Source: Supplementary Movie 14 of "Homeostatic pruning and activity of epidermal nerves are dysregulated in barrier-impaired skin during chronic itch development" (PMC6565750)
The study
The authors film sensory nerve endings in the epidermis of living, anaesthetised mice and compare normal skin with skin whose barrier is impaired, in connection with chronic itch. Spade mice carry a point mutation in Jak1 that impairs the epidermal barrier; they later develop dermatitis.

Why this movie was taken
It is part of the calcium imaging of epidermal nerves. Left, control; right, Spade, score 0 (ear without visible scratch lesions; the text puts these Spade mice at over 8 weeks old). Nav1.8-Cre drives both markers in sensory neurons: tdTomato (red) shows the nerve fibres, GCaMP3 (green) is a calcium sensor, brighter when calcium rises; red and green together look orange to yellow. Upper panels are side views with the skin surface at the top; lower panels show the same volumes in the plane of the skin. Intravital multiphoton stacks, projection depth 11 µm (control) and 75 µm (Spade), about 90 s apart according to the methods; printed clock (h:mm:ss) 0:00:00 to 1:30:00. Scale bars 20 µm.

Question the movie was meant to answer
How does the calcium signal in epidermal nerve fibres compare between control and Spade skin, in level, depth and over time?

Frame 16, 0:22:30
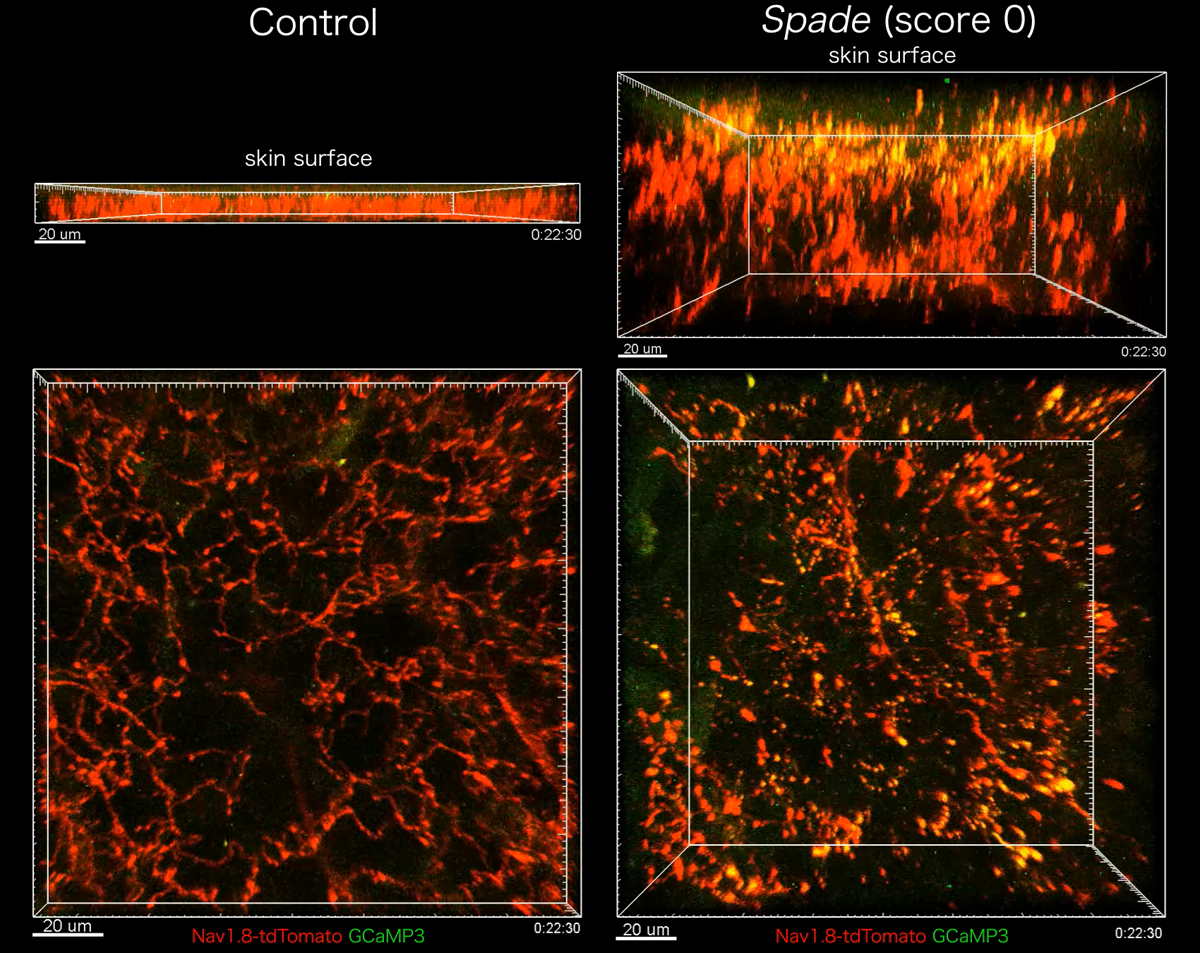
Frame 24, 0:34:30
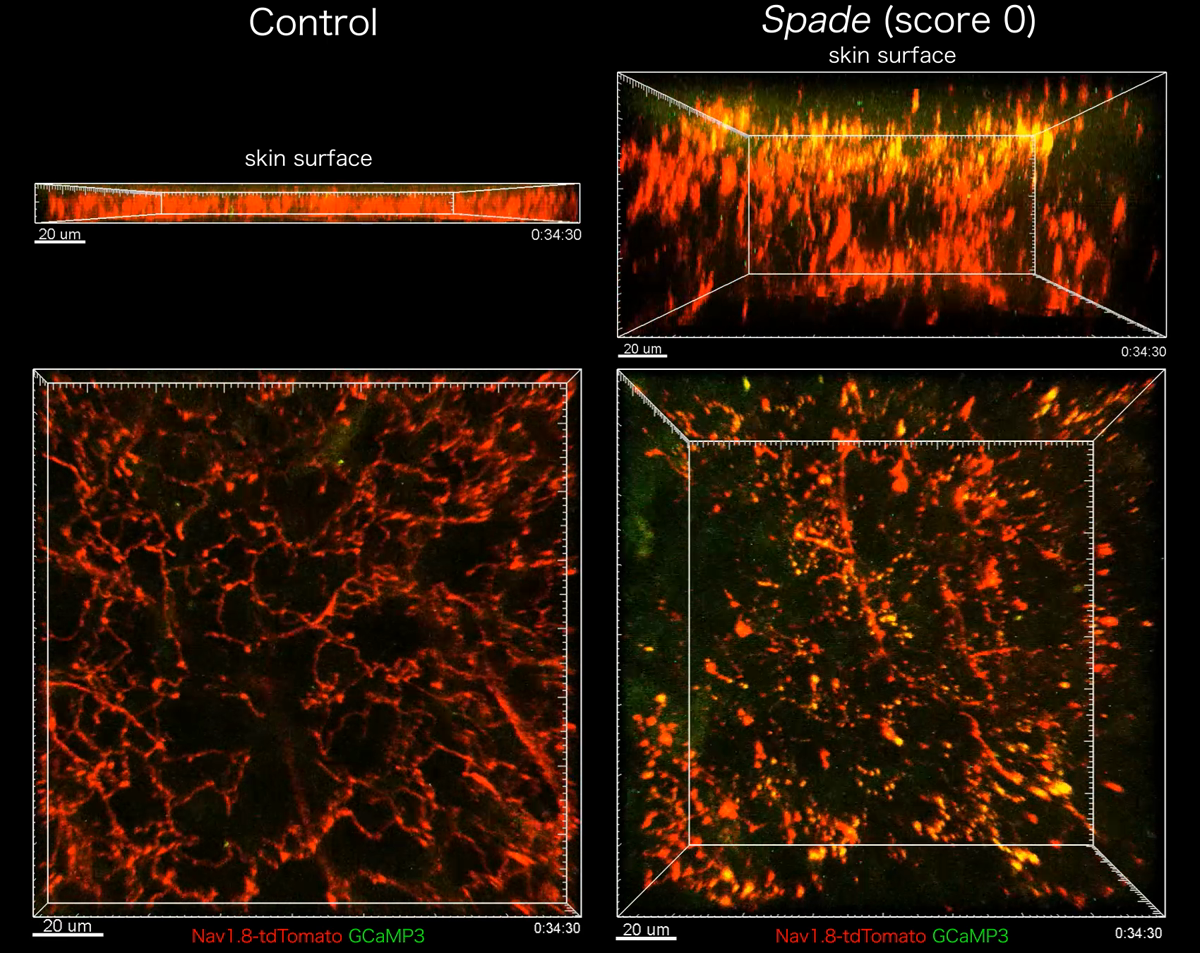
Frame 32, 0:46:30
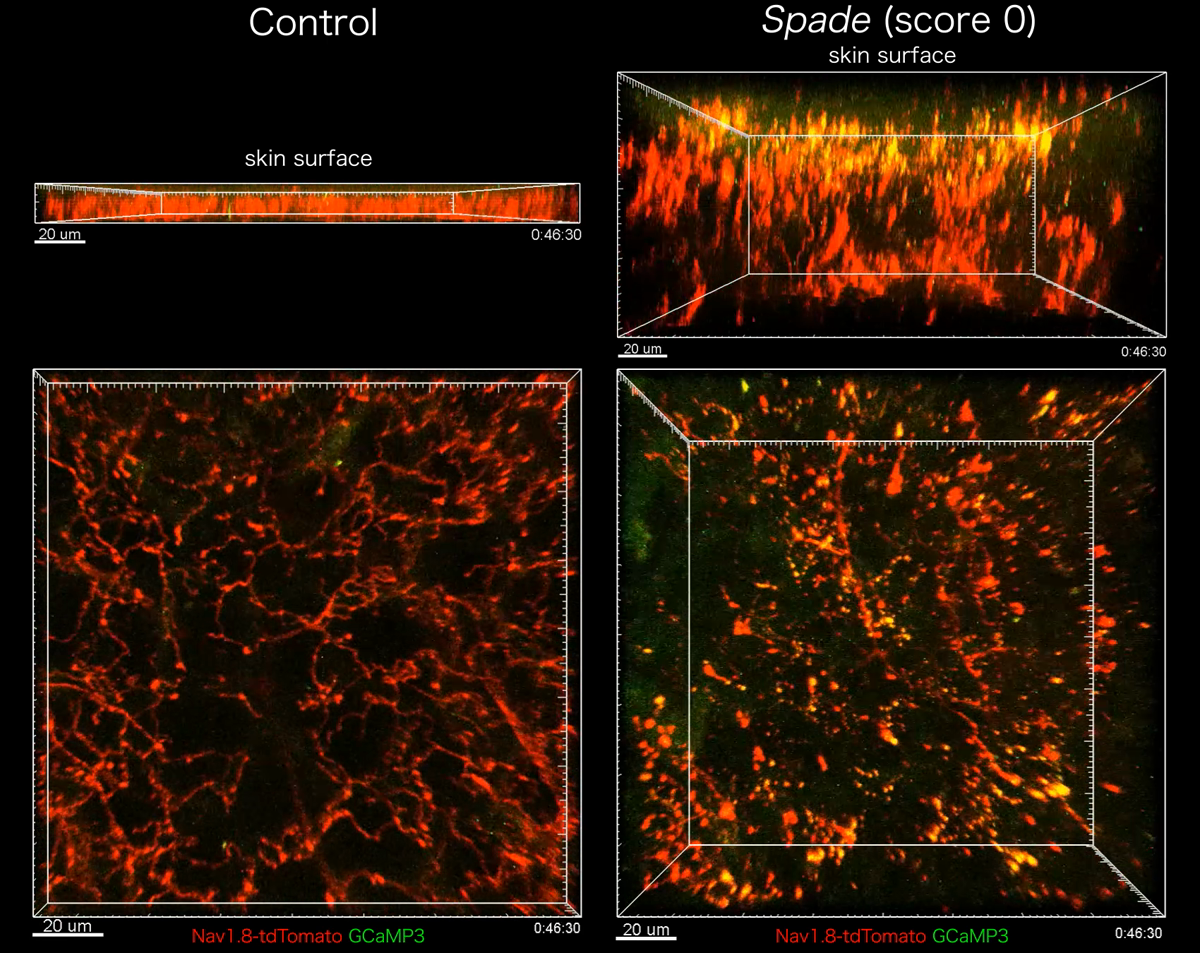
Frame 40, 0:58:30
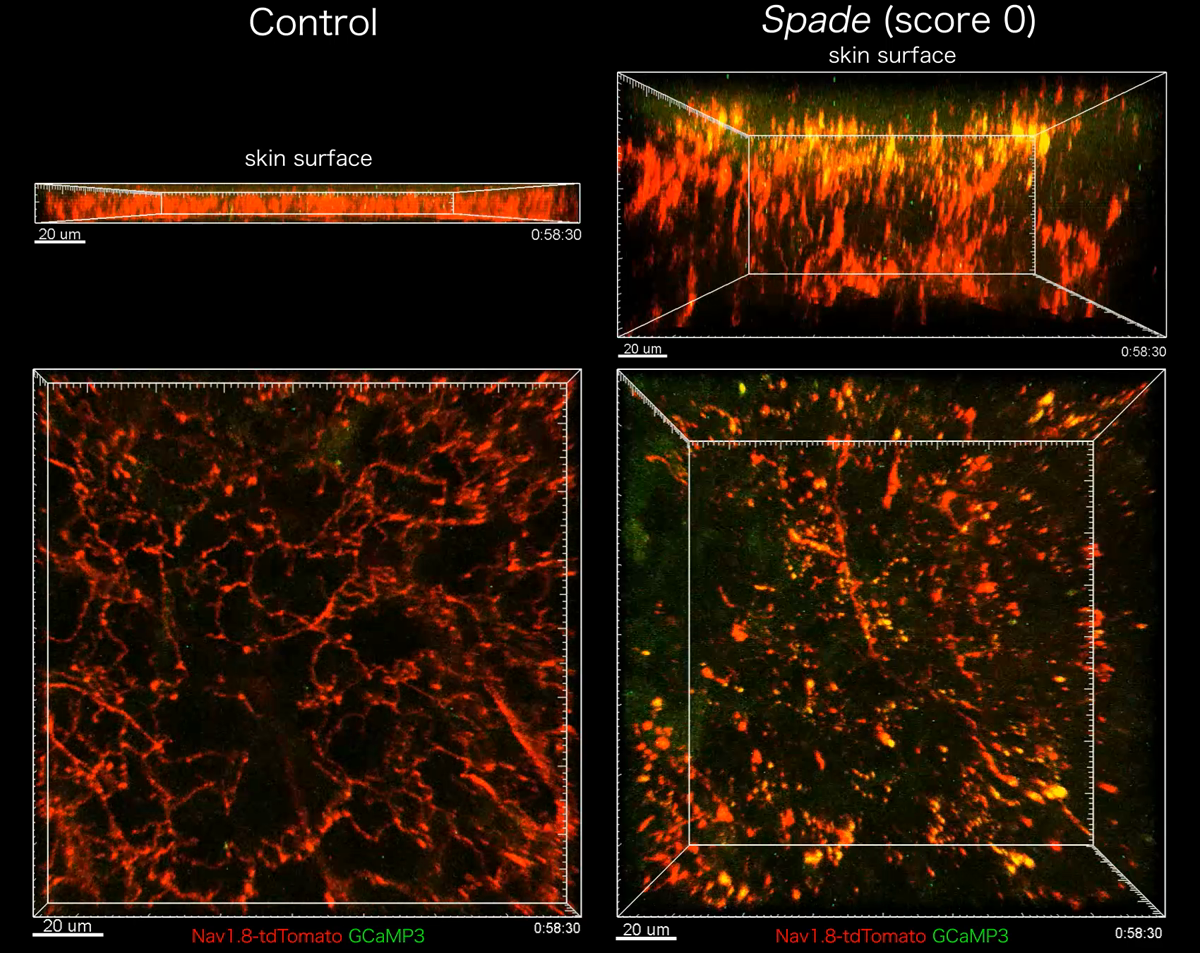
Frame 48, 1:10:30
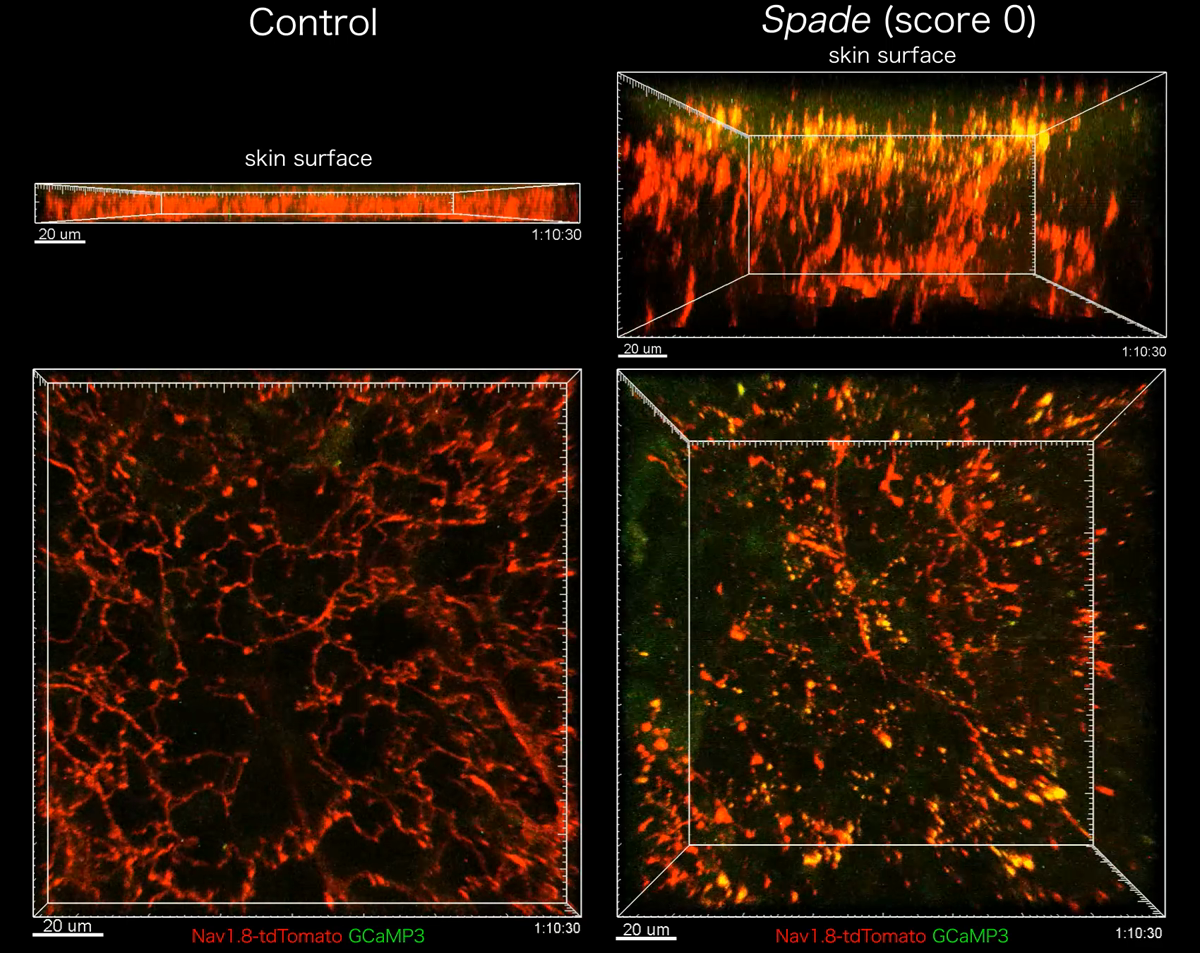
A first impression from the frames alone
Calcium pulses in one nerve branch grow from spots to the whole branch but do not enter the trunk. Seen: early GCaMP3 rises are confined to the tip, the junction or mid-branch (0:15:00, 0:22:30, 0:42:00, 0:46:30). Those at 1:04:30, 1:12:00 and 1:15:00 to 1:18:00 fill the visible branch, the last staying up for three stacks. tdTomato does not rise with them, and the trunk below shows no matching rise. The study's Supplementary Movie 15 already calls this branch an oscillation; the spatial recruitment over an hour and the apparent stop at the junction are the extra points. Established: local channel entry and store release can be confined to a terminal, whereas propagated spikes usually raise calcium along an axon. Inference: several initially independent calcium sites in one ending may become coupled as its excitability rises, with a barrier to spread at the branch point. Brief trunk spikes between 90 s stacks could be missed.

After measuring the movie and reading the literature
Nerve branch pulses after losing a visible link
One skin nerve branch in an itchy mouse flashes repeatedly with calcium, as the authors report, but the flashes do not grow steadily over the hour, and because the branch loses its visible link to a neighbouring fibre before the largest flashes, their apparent stop at its base does not show a barrier.

What cannot be tested comes first: whether the branch is truly cut needs raw z-stacks, and its calcium mechanism needs drugs and faster scans. This is one branch in one animal.

The branch does pulse. GCaMP3 at its tip rises by a third to four fifths in 11 of 60 stacks while tdTomato hardly moves, although red is clipped in the brightest pixels. Movie 15 is the same branch in the same recording (r = 0.95) and Figure 6b prints it, so the pulses are the authors' result.

Growth from spots to the whole branch is not supported. Only 1 of 16 events, at 1:12:00, is nearly branch-wide (22 of 31 positions). The event at 1:04:30 covers the distal half; the one at 1:15-1:18 covers 4, 9 and 3 positions. Extent shows no significant trend with time in either rendering; half-width does in one (p 0.04, uncorrected). Extent follows peak size (rho 0.78 and 0.69), so larger pulses simply cross the threshold at more places. Two supposed spots, at frames 16 and 32, come with swelling of the red fibre.

The stop at the junction is apparent only. The trunks stay within about 10% at all 11 events checked, and Movie 13 shows that a spike reaching a dermal fibre would be visible. But the junction itself is doubtful. Around frames 20-23, after the base swells, the red link to the beaded fibre falls from a median of 91 to 34 and stays down, while a control link inside the branch does not weaken; the full-depth movie shows the same loss. The upper vertical fibre is bright in Movie 14 but near background in Movie 15's shallower volume at frames 26-48, so its meeting with the branch is at least partly overlap in depth.

Several results speak against a clean cut. The lower fibre was fading beforehand, the branch still touches the deep fibre in projection, the pulse rate does not clearly change (3 in 21 stacks, then 12 in 58), and the shaft does not dissolve.

I infer that a detaching ending (45%) and an intact ending with local calcium (40%) are nearly level. The paper already links local and repetitive rises to pruning. In culture, cut sensory axons show an early and a late rise; repeated pulses in a detached piece would be new, but are unproven. Tracing the stacks at 0:27-0:36 would decide.

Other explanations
1. Intact branch, joined to the deep vertical fibre, with local non-propagating calcium; size follows amplitude. About 40%. For: projected contact, flat trunk, no clear rate change at the link loss. Against: vertical fibre absent from the 45 µm volume at frames 26-48.
2. Spikes enter the trunk but are missed by 90 s sampling or hidden by maximum projection. About 10%. For: one stack per 90 s. Against: branch high in the same stacks with no trunk change above 10%.
3. Coupling of several calcium sites plus a branch-point barrier (first reader). About 3%. For: frame 49 is widest; half-width trend p 0.04 in 1 of 2 renderings. Against: extent has no significant trend in 2 of 2; later events shrink; extent follows amplitude.
4. Focus or shape change as the source of the pulses overall. About 2%. For: red rises at frames 16-17 and 32. Against: red -4 to +3% at the 11 tip frames.

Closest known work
PMC6565750 (source, opened): nearest. Same branch, pulses shown as repetitive. Left over: spatial kymograph, trunk comparison and link loss, for 1 branch.
PMC8612704 (opened, passages): single mouse DRG axons in culture cut by laser: one calcium peak spreading from the cut and quickly cleared, then after nearly 4 h a second influx before fragmentation. Same: calcium in a detached sensory axon. Differs: two phases, no repeated reversible pulses in the passages read; not in skin.
PMC8973397 (opened, passages): cut DRG axons in culture, immediate rise, return to baseline, rise hours later. Same and different as above.
PMC3780720 and PMC9856751 (abstract openings only): zebrafish detached axon fragments; mechanical tearing of Drosophila neurites. Neither opening mentions calcium.

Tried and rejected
Recruitment over time: extent and half-width in two renderings; only 1 of 4 tests reaches p 0.04, uncorrected. Focus artefact for the main tip pulses: rejected by flat red, with clipping as caveat. Movie 15 as replicate: rejected, same recording. Link loss as fading or endpoint error: the control link within the branch does not weaken, the jitter check agrees but is weak; the gradual fading of the lower fibre remains against a sudden cut. A change of pulse rate at the link loss: none clear, 0.14 and 0.21 per stack. Side-view differences give a local spot at frames 29, 44, 49 and 52 but could not place the trunk in depth. A first run of the control analysis returned no output and a first depth script stopped on an error; both were rerun. Hand-placed waypoints on perspective projections limit everything.

